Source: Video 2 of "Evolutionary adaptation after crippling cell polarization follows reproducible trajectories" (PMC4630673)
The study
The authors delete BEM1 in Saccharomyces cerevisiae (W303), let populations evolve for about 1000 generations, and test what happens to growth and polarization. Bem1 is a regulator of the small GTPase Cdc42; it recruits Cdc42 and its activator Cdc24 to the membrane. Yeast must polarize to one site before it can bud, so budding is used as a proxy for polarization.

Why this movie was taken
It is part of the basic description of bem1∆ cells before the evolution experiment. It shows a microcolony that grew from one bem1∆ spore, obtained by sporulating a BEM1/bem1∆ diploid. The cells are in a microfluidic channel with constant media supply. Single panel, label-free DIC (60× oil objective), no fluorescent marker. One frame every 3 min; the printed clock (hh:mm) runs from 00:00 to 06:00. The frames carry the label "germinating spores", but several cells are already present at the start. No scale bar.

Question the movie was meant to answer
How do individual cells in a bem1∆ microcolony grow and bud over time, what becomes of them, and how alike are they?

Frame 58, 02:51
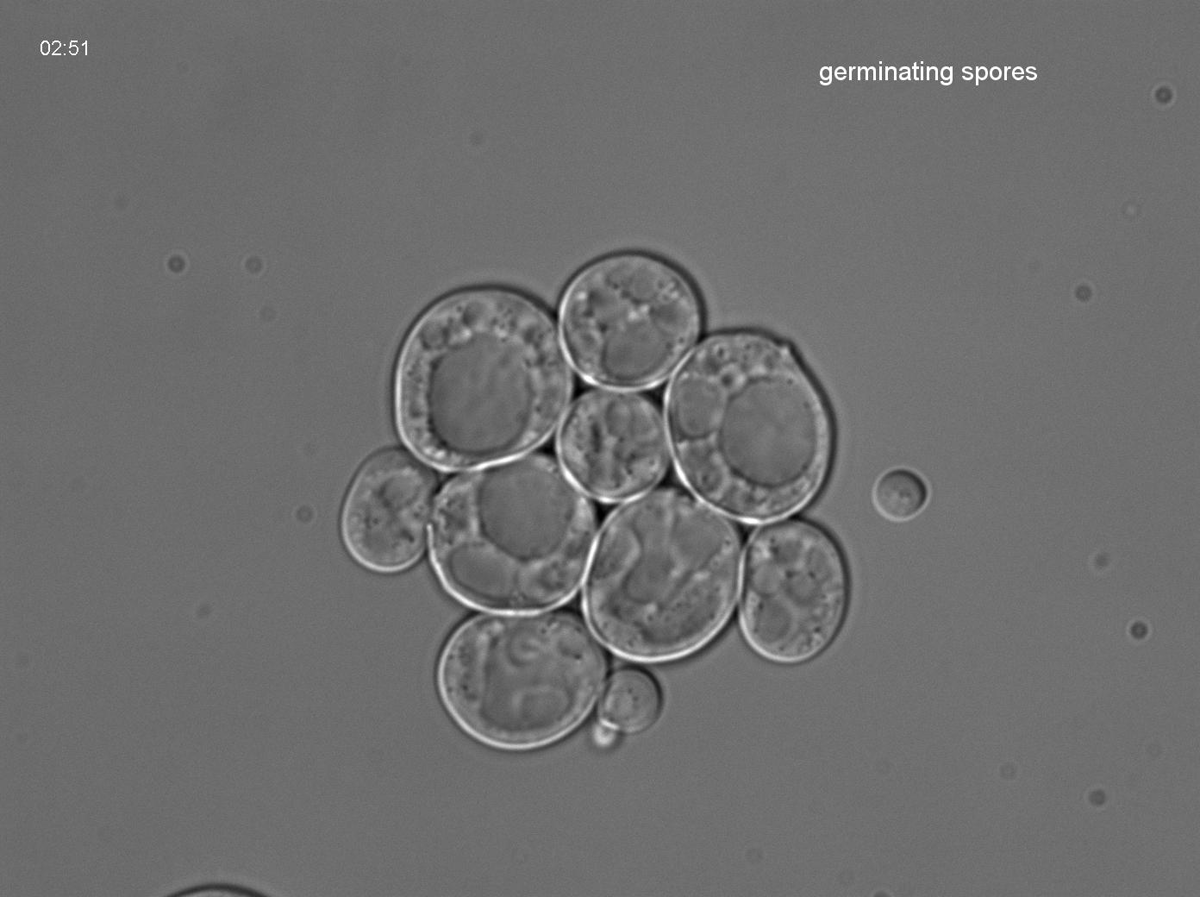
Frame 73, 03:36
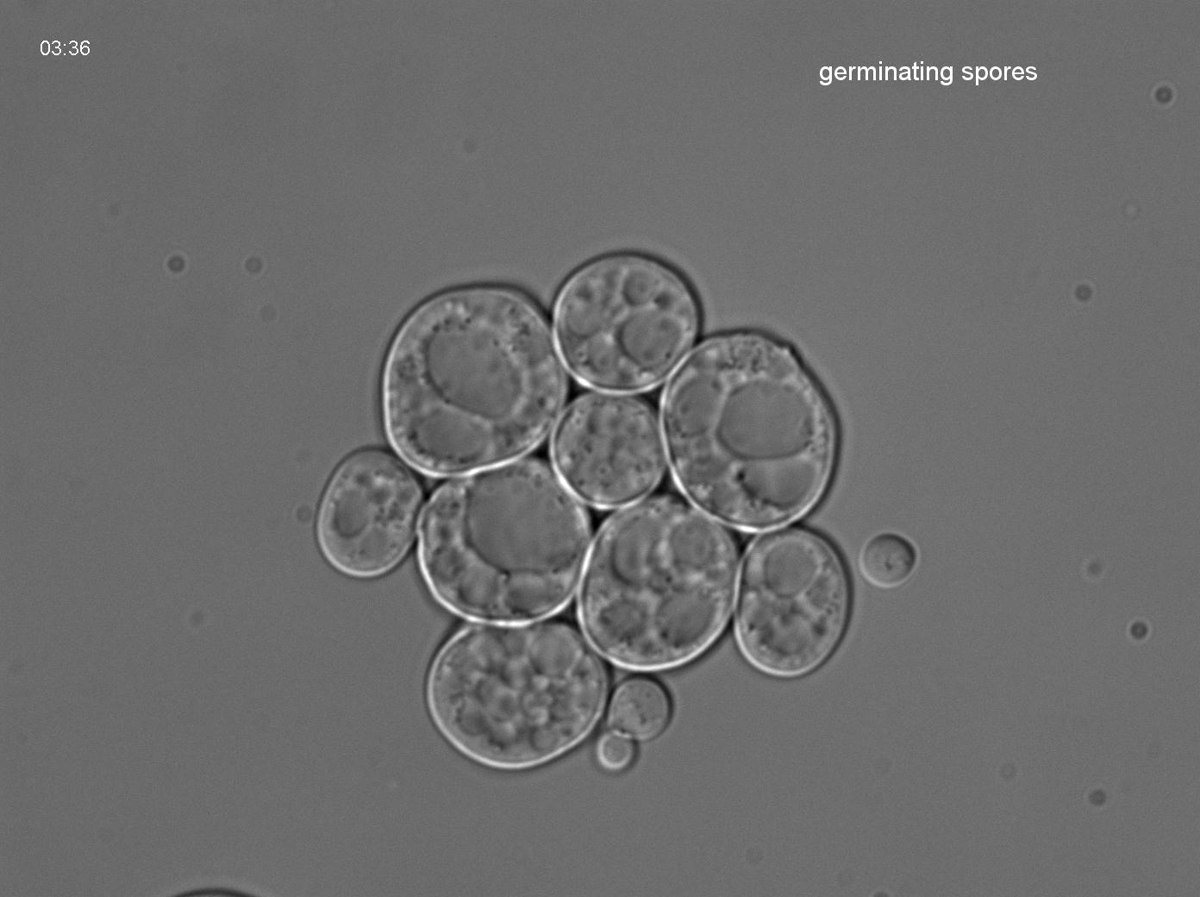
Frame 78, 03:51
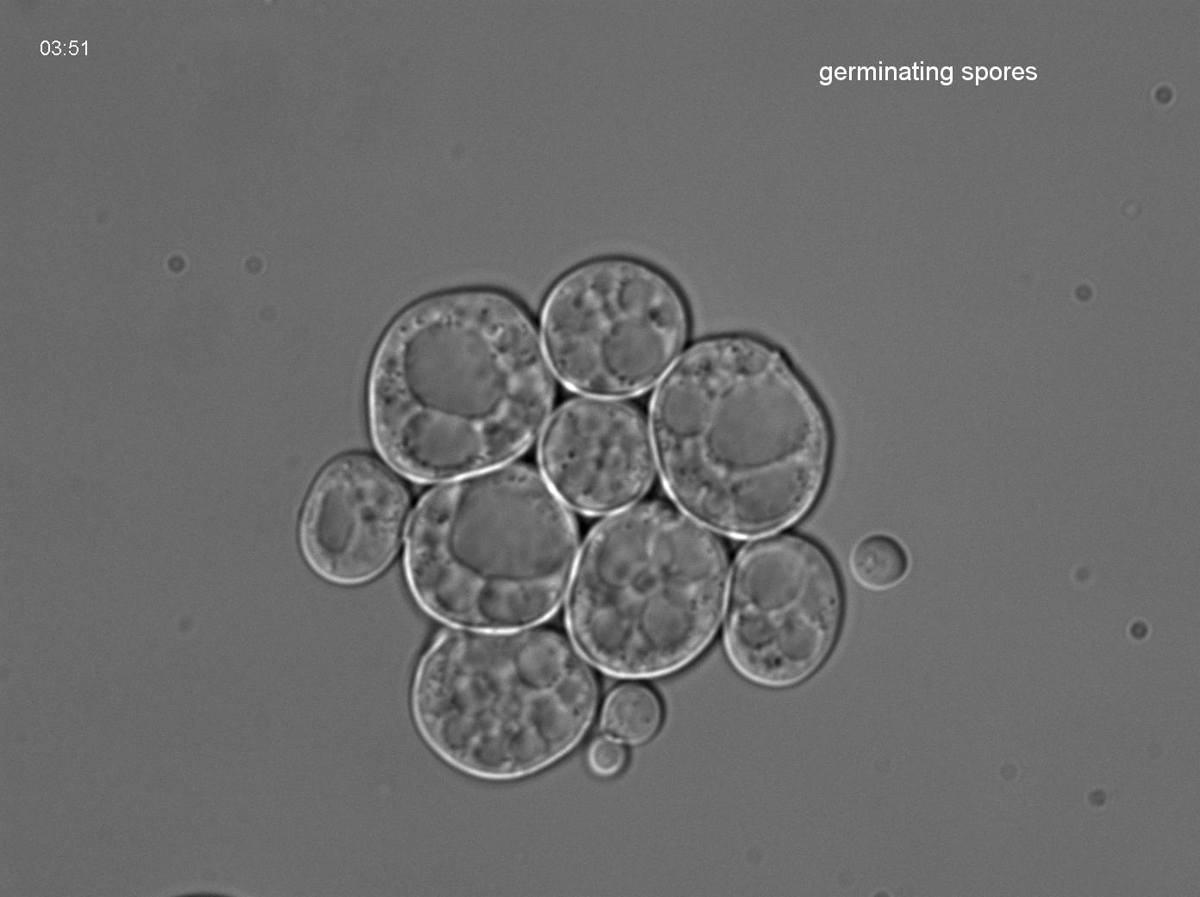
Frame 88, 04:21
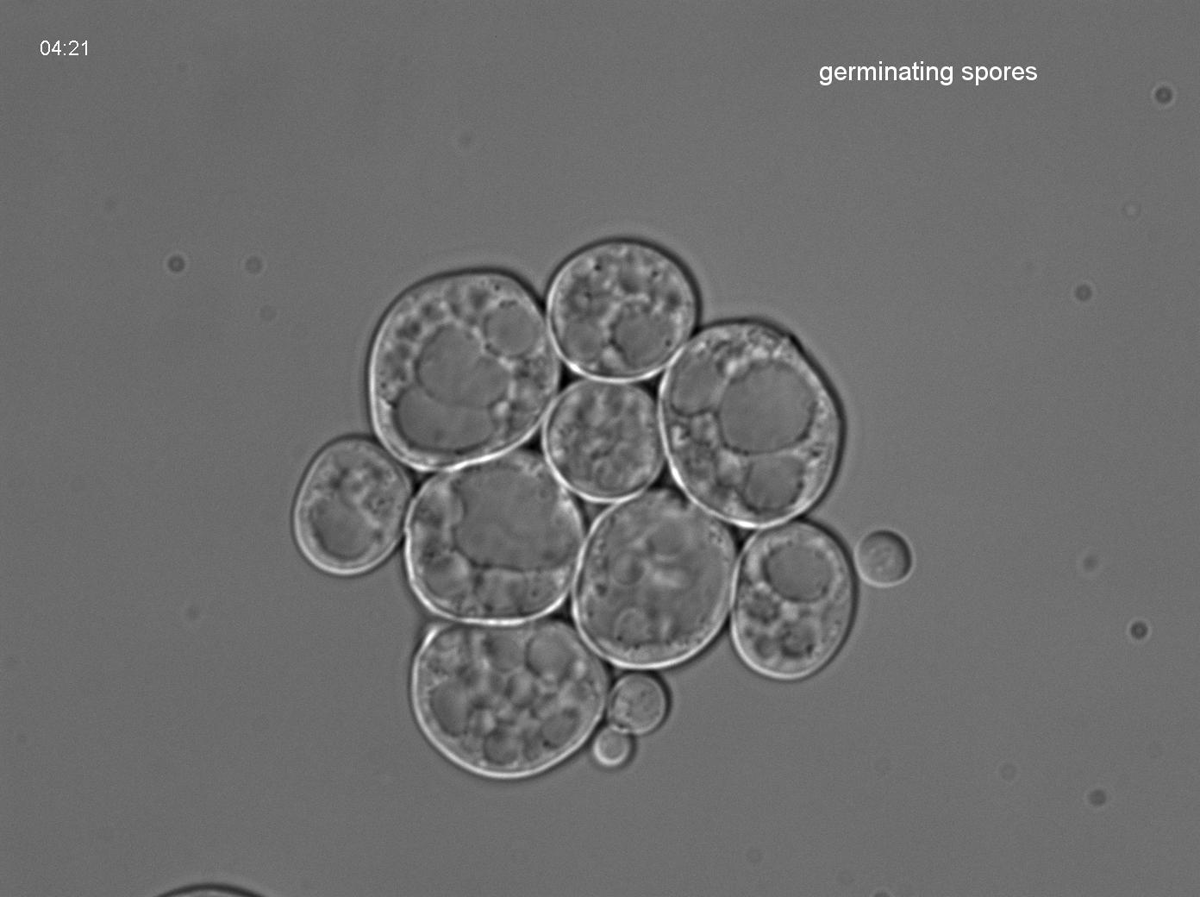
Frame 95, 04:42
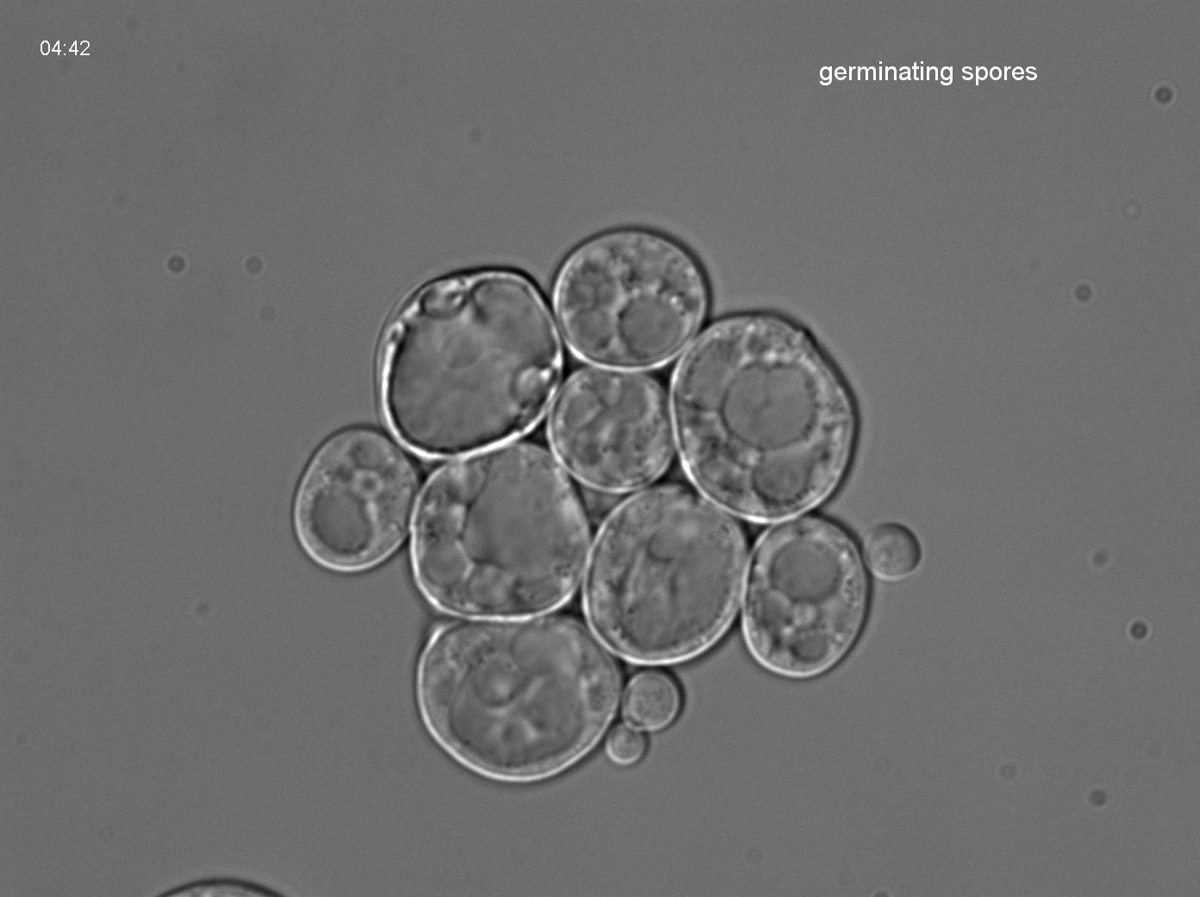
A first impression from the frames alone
A tiny daughter makes a bud after almost no growth in about three hours. Seen: the daughter is free by 02:36, hardly enlarges, then produces an outgrowth by 05:12 that is about half its width by 06:00. Its mother also budded twice while barely enlarging. Known: wild-type daughters normally grow substantially before Start, and small daughters delay longest. Inference: here budding appears limited by waiting time, not by size, and the lineage stays small across two generations. A heritable state could explain this: altered Whi5/Cln control, mitochondrial deficiency, aneuploidy, or a favourable ratio of polarity factors to cortex. This separates two defects that population growth would blend: large cells that grow but do not polarize, and small cells that polarize but do not grow.

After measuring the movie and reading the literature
One slow, small bem1∆ daughter still buds
In one colony of mutant yeast where most cells swell into giants, one small daughter cell enlarged slowly, by roughly 12-36% in volume over about two hours, and then budded, at a size smaller than the one wild-type daughter we could follow to budding but not far outside the ordinary range.

Yeast lacking Bem1 struggle to choose a bud site, and most keep swelling. The first reader saw the reverse in this colony: a very small daughter that buds after hardly growing, and proposed a small, heritable state that buds by waiting time. That mechanism cannot be tested here: the frames are label-free and single-plane, and there is one mother and one daughter.

The event itself is real, in one cell. The smallest cell loses its bud between frames 52 and 53, and a cell of equal fitted radius appears beside the oval; their identity is inferred. The freed cell makes a bud from its own outline at 05:06-05:12, before the neighbouring giant lyses, and the bud reaches nearly half its width by 06:00. The mother starts a second bud as the first leaves.

The description needs correcting. The daughter grows: its radius rises from 23.0 to 25.5 px over 2.15 h, a 36% volume gain, although edge-based measures give 25% or only 12%. Its size at budding could not be measured. It is not extremely small: in Video 1, at the same pixel scale, a wild-type daughter went from 26.5 to about 29.5 px and budded. The bem1∆ mother (27.5-29 px) matches that. The daughter does not quite: at its last good fit it has about 0.65 of that volume, which leaves the first reader some ground.

Growth is slow: about 0.15 per hour, against 0.31 in the one tracked wild-type daughter. Two larger sisters that did not bud read 0.36-0.39 by eye, but one giant read only 0.23, so slowness is not unique to this line.

The likeliest account, untested, is that bem1∆ cells vary in whether they polarize: those that succeed put growth into buds and stay small, those that fail swell. A small newborn then has an ordinary long wait. Video 5 shows one similar line; Video 1's bem1∆ family shows none.

The source paper already reports the main point. Its legend names large lysing cells and small, fast-dividing ones, and Figure 1C is a still with this daughter and her bud. Its timing histogram omits daughters on purpose. A later model makes budding depend jointly on radius, G1 time and Cdc42 concentration. What remains is small: one daughter's timing, and slow growth in one line the legend calls fast dividing.

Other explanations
1. Slow-growing lineage state (petite, aneuploid or other mutation) that stays small and so keeps budding; about 18%. FOR: low growth of D and of M plus bud. AGAINST or weakening: one related pair; the lower-left giant also read only 0.23 /h; small birth size or vacuole content could do it. Untested.
2. Budding limited by waiting time, not size; about 14%. FOR: wait of at least 2.5 h, growth perhaps only 12%, smaller than the tracked wild-type daughter. AGAINST: D did grow, so time and size are confounded in one cell.
3. Heritable Whi5/Cln change; about 3%. FOR: small at budding. AGAINST: such a change should shorten G1 (established knowledge), whereas D waited long; M is wild-type sized.
4. Suppressor such as bem3 loss; about 2%. AGAINST: the paper found its founder colony still behaved like fresh bem1∆, and suppressed cells grow faster. Not sequenced here.
5. Artefact; about 3%. Debris instead of bud is excluded by outline and timing. Mistaken identity of D (washed-in cell) is unlikely but not excluded; it would remove the mother-daughter link, not D's budding.

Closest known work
- PMC4630673, the source (opened in passages), is nearest: same movie, small and giant cells named. Left over: daughter timing, and that this one line grows slowly although the legend says "fast dividing".
- PMC10067261 (opened in passages), nearest outside it: model in which budding needs minimum radius, minimum G1 time and minimum Cdc42 concentration, with death above a maximum radius and bud-only growth after polarization. Same: cells that pass stay small, cells that fail swell and die. Differs: model and population data; no such lineage found in passages read.
- PMC10579396 (opened in passages): bem1∆ polarization depends on GAP/Cdc42 copy-number ratio. Same: possible source of variation. Differs: inducible Cdc42, no lineage tracking found.
- PMC6386581 (not opened, abstract only): excessive size impairs cell-cycle progression; not bem1∆.

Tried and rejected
- First DIC-ring track lost D; whole-image background edge fit escaped. Replaced by seeded, local-background fits.
- DIC fits of D after frame 97 locked onto the oval and were dropped. Halo fits at frames 98-109 scatter between 29 and 33 px at the working threshold (one fails at 24 px at another), so they do not settle final size.
- Fits of M at frames 50-100 (25.5-31.5 px) are disturbed by neighbours and buds; only frames 1, 20, 40, 113-121 were used.
- My first draft called 20.5-28.5 px the range of other wild-type cells. Withdrawn: the 20.5 px object is a bud, some others may be, and 28.5 px is the tracked daughter again.
- Outgrowth as lysis debris: rejected. Duplicate frames: none.
- M swings between frames 111 and 112; a rotation of the pair is likeliest, a bud swap is not excluded.
- Absolute scale not used; only same-scale pixel comparisons.
- All sizes are 2D; focus can bias them.

